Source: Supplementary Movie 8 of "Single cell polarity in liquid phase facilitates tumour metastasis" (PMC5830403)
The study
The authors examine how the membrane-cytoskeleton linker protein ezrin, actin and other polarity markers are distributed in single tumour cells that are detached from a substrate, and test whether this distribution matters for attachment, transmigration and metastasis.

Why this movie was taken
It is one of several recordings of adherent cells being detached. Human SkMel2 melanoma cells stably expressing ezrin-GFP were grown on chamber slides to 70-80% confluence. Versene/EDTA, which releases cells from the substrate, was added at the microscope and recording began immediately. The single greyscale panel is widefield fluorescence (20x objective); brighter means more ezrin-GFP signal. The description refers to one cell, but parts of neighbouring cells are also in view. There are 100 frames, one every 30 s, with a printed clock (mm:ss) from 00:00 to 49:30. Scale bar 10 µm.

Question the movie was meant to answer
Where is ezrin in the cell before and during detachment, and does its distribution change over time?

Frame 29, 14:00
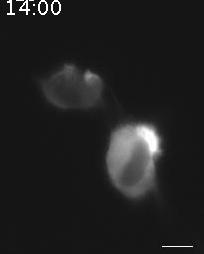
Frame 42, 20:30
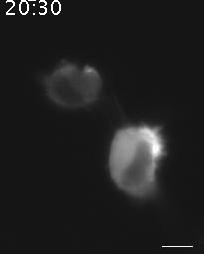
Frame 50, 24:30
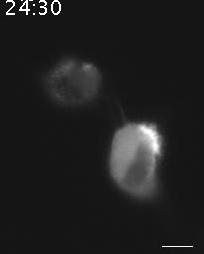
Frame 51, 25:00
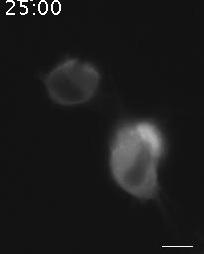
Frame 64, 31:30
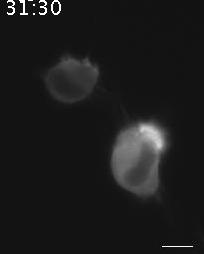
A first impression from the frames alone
The ezrin cap keeps compacting for 35 min after the cell body has stopped shortening. Frames: from 14:00 the body stays about 23-24 µm long, yet the cap shortens from about 10-11 to 8-9 µm, gains contrast over the cytoplasm, and becomes a spiky knob with a sharp inner border. Early shortening of the patch can be explained by passive retraction of the stretched cell, but this late phase largely cannot. Inference: local actomyosin contraction, lateral clustering of ezrin-bound membrane proteins, or inward cortical flow continues in a cell with few adhesions. The cap never spreads into the relaxed cortex, so there is either a diffusion barrier or active confinement. Saturation, tilt and focus drift weaken the intensity part, but the change in length is harder to explain that way.

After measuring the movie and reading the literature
Ezrin cap reshapes while the cell shrinks
In one melanoma cell of three filmed, the bright ezrin patch becomes shorter and more knob-like after rounding, but the outlines of the cell and its nucleus shrink too, which accounts for about half to two thirds of the shortening, and tilting is not ruled out.

When this melanoma cell is released with EDTA, an ezrin-rich stripe on its flank becomes the pole of the rounded cell. The first reader proposed that the patch goes on compacting for 35 minutes after the body has stopped shortening, so that passive retraction cannot explain it. The decisive tests (3D cap area, a neutral membrane marker, myosin imaging or inhibition after rounding) cannot be run on a single-plane, single-channel movie. Those that can be run mostly count against it.

What is seen, in one cell: the cap shortens from about 10.1 to 8.2 µm, mainly after frame 62, and changes from a smooth crescent to a spiky knob. Its length-to-width ratio falls from 2.1 to 1.6 after frame 61. Thickness and area depend on the baseline. From frames 44-67 onward the cap thickens and keeps its area; from frame 29, a strongly saturated frame, it does not thicken and its area falls 17%, about as much as the body scaling predicts. An aggregation score of the paper's form stays flat.

The premise of a finished body fails. Its long axis is nearly steady, but the short axis falls from 17.3 to 15.6 µm and projected area from 326 to 274 µm². The nucleus narrows in projection and the neighbouring cell shrinks too. Imposing the change of body outline on the early cap predicts 50-67% of the shortening; 5-11% of cap length remains unexplained, along with thickening from the later baselines. Blur shortens the cap but does not thicken it, and the cap saturates, so contrast adds little.

It does not repeat: 0 of 2 other detachment movies. In Movie 5 the pole shrinks and thins; in Movie 7 the signal spreads along the cortex.

The source paper already gives folded membrane and an actin neck, active myosin light chain at the pole, and cap-like and spot-like forms. It cites this movie only for its flank origin and does not time a change of form. In T cells, ERM caps and a myosin-dependent contracted uropod are known; stable-bleb cells keep ezrin at the rear by cortical flow.

I favour continued whole-cell rounding carrying a patch that does not spread (50%), then tilt into profile (25%), then local contraction (20%). The cause is untested. What is left as new is small: a timed crescent-to-knob change in 1 of 3 cells.

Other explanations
1. Rotation or tilt into profile (about 25%). FOR: nucleus projection narrows and its axis turns from -25 to -34 degrees after frame 61; cap moves out and late spikes appear in profile; score stays flat. AGAINST: nucleus-to-cap distance (12.2 to 11.9 µm) and direction (73 to 72 degrees) stay fixed after frame 61. A single plane cannot exclude it.
2. Local actomyosin contraction or neck constriction at the cap (about 20%). FOR: length and thickness left over after scaling; source shows P-MLC at the pole, fewer polarised cells with blebbistatin or dnMLC, more with calyculin A, and actin fibrils in the neck. AGAINST: flat aggregation score, no area loss after frame 62, 0 of 2 repeats, no actin or myosin channel here.
3. Focus, gain steps and saturation alone (about 5%). FOR: jumps at frames 13 and 51; blur of sigma 3 px shortens the cap 0.5-1.1 µm; refocus after frame 51 could add to apparent thickening. AGAINST: the same blur does not thicken it noticeably, and sigma 1 does almost nothing.
4. Diffusion barrier or active confinement: no test here separates it from stable anchoring.

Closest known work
Nearest: PMC5830403 (source, opened). Same cell and pole, both pole shapes, folds, actin neck, MLC dependence. Left as new: only the timed crescent-to-knob change in 1 cell.
PMC3619129 (passages opened): T-cell ERM/flotillin caps and contracted uropod; uropod contraction needs Rho-kinase/myosin while capping of flotillins and PSGL-1 does not. Differs: chemokine or mutant ezrin, leukocytes, no detachment.
PMC4328143 (passages opened): stable-bleb cells with rear ezrin, kept by contractility and cortical flow. Differs: zebrafish progenitors, flow measured.
PMC11720075 (passages opened): ezrin-polarised CTCs in patients, immunostained.
PMC2808253 (not opened, abstract only): ERM clusters persist in T cells without a stable uropod.

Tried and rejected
My first reading, that cap area is simply kept while thickness grows, was narrowed: it holds from frames 44-67 onward, not from frame 29. First affine control included the cap in the body; repeated with the cap excluded. Arc length along the outline: unstable. Thresholds of 1.8x: dominated by the frame 51 jump. Absolute intensity: saturated and stepped. Outline at 0.7x cytoplasm: erratic. Cap length/body minor axis falls only 0.580 to 0.519. Frames 51-57 not used as evidence of compaction (focus step).

